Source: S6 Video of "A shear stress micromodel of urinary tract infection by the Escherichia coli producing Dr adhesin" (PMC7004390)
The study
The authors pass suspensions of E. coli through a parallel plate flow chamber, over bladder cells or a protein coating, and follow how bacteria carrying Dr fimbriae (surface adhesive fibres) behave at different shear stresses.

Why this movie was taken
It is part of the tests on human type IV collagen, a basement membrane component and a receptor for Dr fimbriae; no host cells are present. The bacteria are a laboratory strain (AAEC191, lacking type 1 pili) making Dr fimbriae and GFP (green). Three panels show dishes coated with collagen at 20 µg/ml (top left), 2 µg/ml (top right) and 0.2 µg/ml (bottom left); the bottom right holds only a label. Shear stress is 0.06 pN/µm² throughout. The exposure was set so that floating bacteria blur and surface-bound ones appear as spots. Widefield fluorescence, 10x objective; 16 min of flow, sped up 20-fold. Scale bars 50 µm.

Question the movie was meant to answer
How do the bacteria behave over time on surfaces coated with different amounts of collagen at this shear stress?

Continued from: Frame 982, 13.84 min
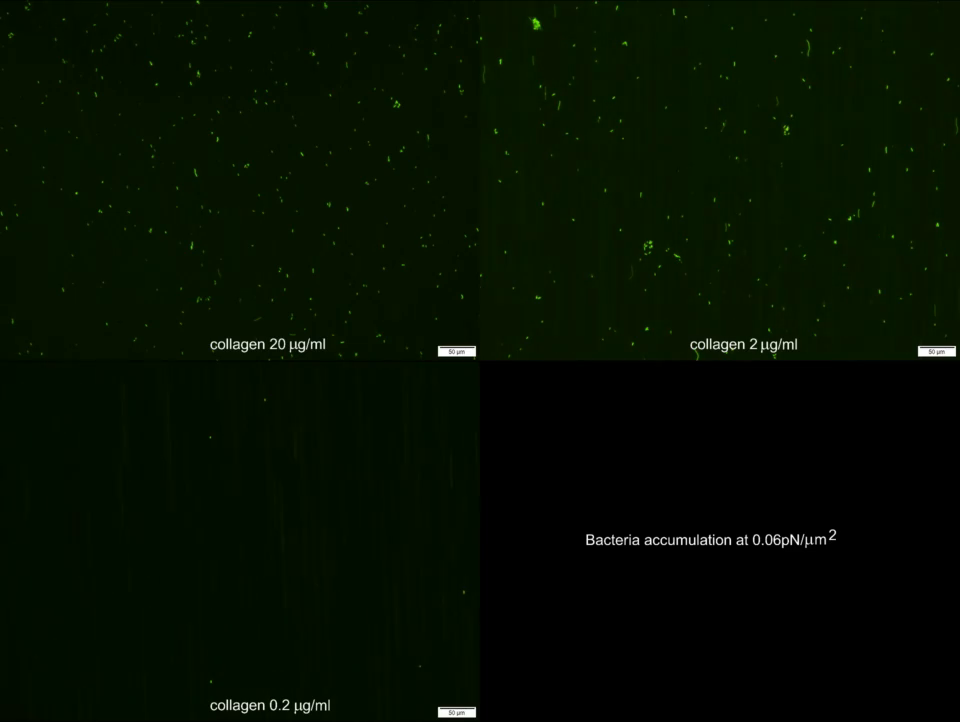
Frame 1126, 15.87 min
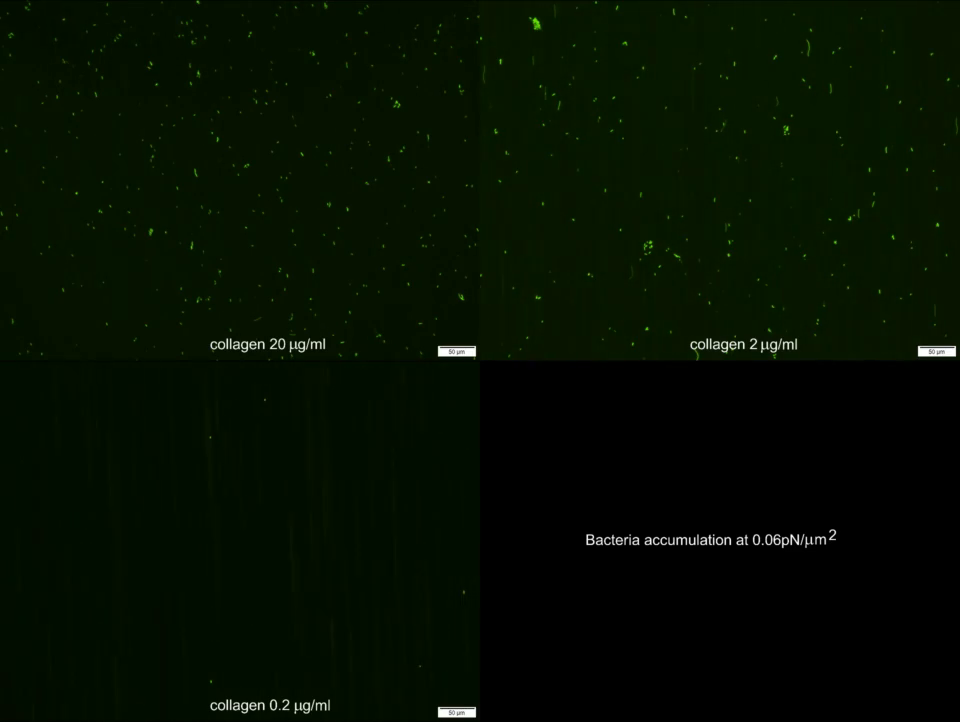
Dr fimbriae keep nearly all bound bacteria on collagen to the end of the recording, so the surfaces still differ mainly in how often they catch new cells. On 0.2 µg/ml the late fifth cell proves firmly held and all five remain. No lasting sixth joins, although bacteria still stream past.

On 20 µg/ml the anchored population persists and nearly 40 more cells join, bringing it to about 310. One small spot becomes a brighter group within about 20 seconds and stays that way, a second brightens about a minute later and also stays, and another becomes a close pair only at the end. Such abrupt gains fit a cell or clump lodging beside bound bacteria better than division. With this many cells on the surface, though, chance alone would bring some arrivals together, so recruitment is not shown.

On 2 µg/ml the clusters and filamentous bodies hold and about 15 cells join, including one that settles in open space.

After 16 minutes no surface shows mass release. Gains during the recording rank with collagen dose, as expected if receptor density sets the odds of forming enough first bonds. Unequal delivery and the 2 µg/ml dish's head start still limit that comparison.

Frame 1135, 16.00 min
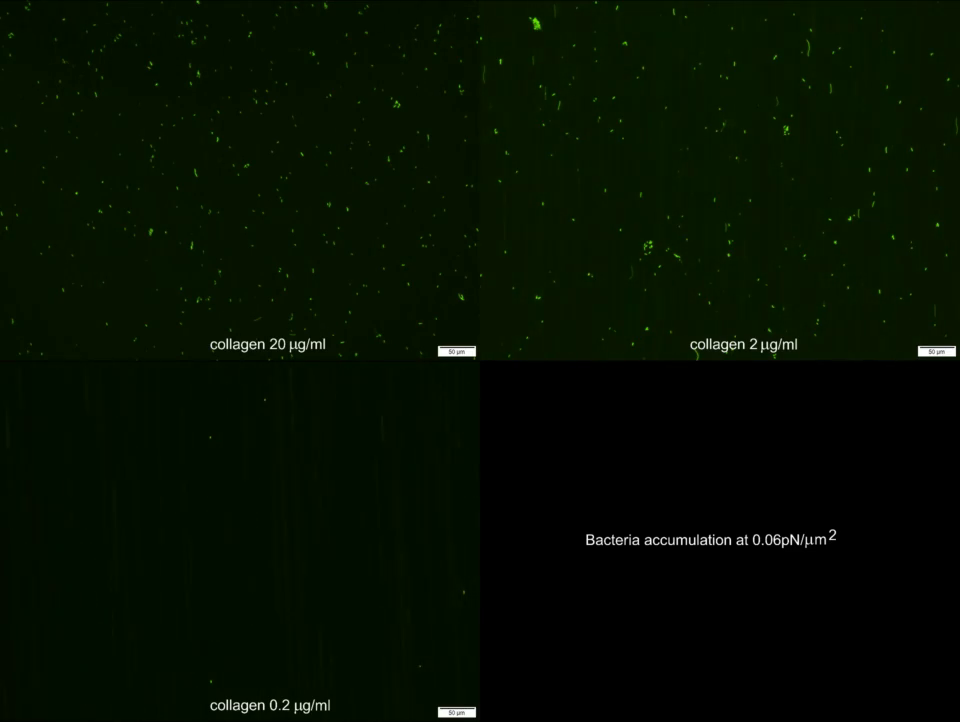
Dr fimbriae hold the bound bacteria in place through these last 8 seconds, with no loss on any surface. All five cells on 0.2 µg/ml stay put while the streaks of passing bacteria change around them, so they are still holding against flow and not resting in still fluid. The single cells and brighter groups on 20 µg/ml, and the clusters and curved filamentous bodies on 2 µg/ml, also keep their places. One new compact cell appears on 20 µg/ml, too late to call captured.

The pause does not show that 20 µg/ml is saturated. At its recent rate of about 18 cells per minute, only two or three arrivals would be expected in this time, and much of the surface is still bare. The movie therefore ends with durable attachment on every coating and the most frequent capture on dense collagen, probably because a passing cell can engage several DraE subunits before drag carries it on.

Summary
Dr-fimbriated bacteria carried along the wall must form enough DraE–collagen bonds to stop before drag sweeps them past. Many bonds sharing the load probably then keep them in place. On 20 µg/ml, about 10 bound cells at the start became about 18 by 0.34 min, nearly 50 by 2.29 min, 95 by 4.32 min, 135 by 5.71 min, 220 by 9.78 min and 310 at the end. Capture quickened to nearly 30 per minute by 5 min, then eased to about 15 to 20. On 2 µg/ml, about 70 cells were already bound. Numbers rose to about 135 by 5.71 min (roughly 11 to 13 per minute), then at about half that rate to about 200, without a plateau. On 0.2 µg/ml, one of two early cells was lost by 0.13 min. Later single captures near 0.3, 3.3, 7.6 and 13.4 min left five bound cells at 16 min, with bacteria still streaming past. No surface showed mass release.

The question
Bacteria accumulate on all three coatings, with gains ranking by collagen dose: about 300 cells on 20 µg/ml, 130 on 2 µg/ml and, net, three on 0.2 µg/ml. Most captured cells hold for minutes, so the difference lies mainly in capture frequency. Comparing 0.34, 5.71, 11.81 and 16.00 min shows this best; the 0.00 min frame shows the 2 µg/ml head start. The movie answers clearly what happened in each dish. It answers only partly whether collagen caused the difference, because each dose has one field and delivery may differ. Companion movies of the study help: a strain without Dr fimbriae leaves no bound cells on 20 µg/ml collagen, so capture needs Dr fimbriae. Dr-bearing cells on passivated, uncoated plastic show only about four stationary spots and no accumulation, which is as few as on 0.2 µg/ml here. The five cells there may therefore not all be held by collagen.

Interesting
1. Receptor density may control capture more than retention. In companion movies at 0.01 pN/µm², 2 and 20 µg/ml end nearly level (about 410 and 440 cells) and 0.2 µg/ml gains about 60. Cells caught on 0.2 µg/ml in another dish mostly stay, about 70 of nearly 100, when shear is raised to 9.2 pN/µm². Sparse collagen may thus need slow flow to start attachment, yet hold firmly afterwards. Moderately sure; single fields. Test with repeated dishes, matched delivery and chloramphenicol, which blocks DraE–collagen binding in other work (PMC2685729).

2. Bound cells can slip and catch again: on 20 µg/ml one came loose near 13.1 min, moved about 14 µm along the flow in 5 seconds and held again. Rebinding may help dense collagen keep its cells. Sure of the event, unsure how common it is. Test by fast tracking of slips at each collagen dose.

3. Long, curved bodies lodge on 2 µg/ml and stay. Extra fimbriae may offset their extra drag. Fairly sure they hold; unsure whether they are filaments or chains. Test with membrane staining at higher magnification.

4. Some small groups on 20 µg/ml grow abruptly, near 10.7, 14.0 and 14.9 min. Overall, newcomers land no closer to bound cells than random points would (about 21 µm in both cases), so recruitment is not needed to explain this, though touching cells cannot be separated here. Test by labelling collagen and sending differently labelled bacteria in sequence.

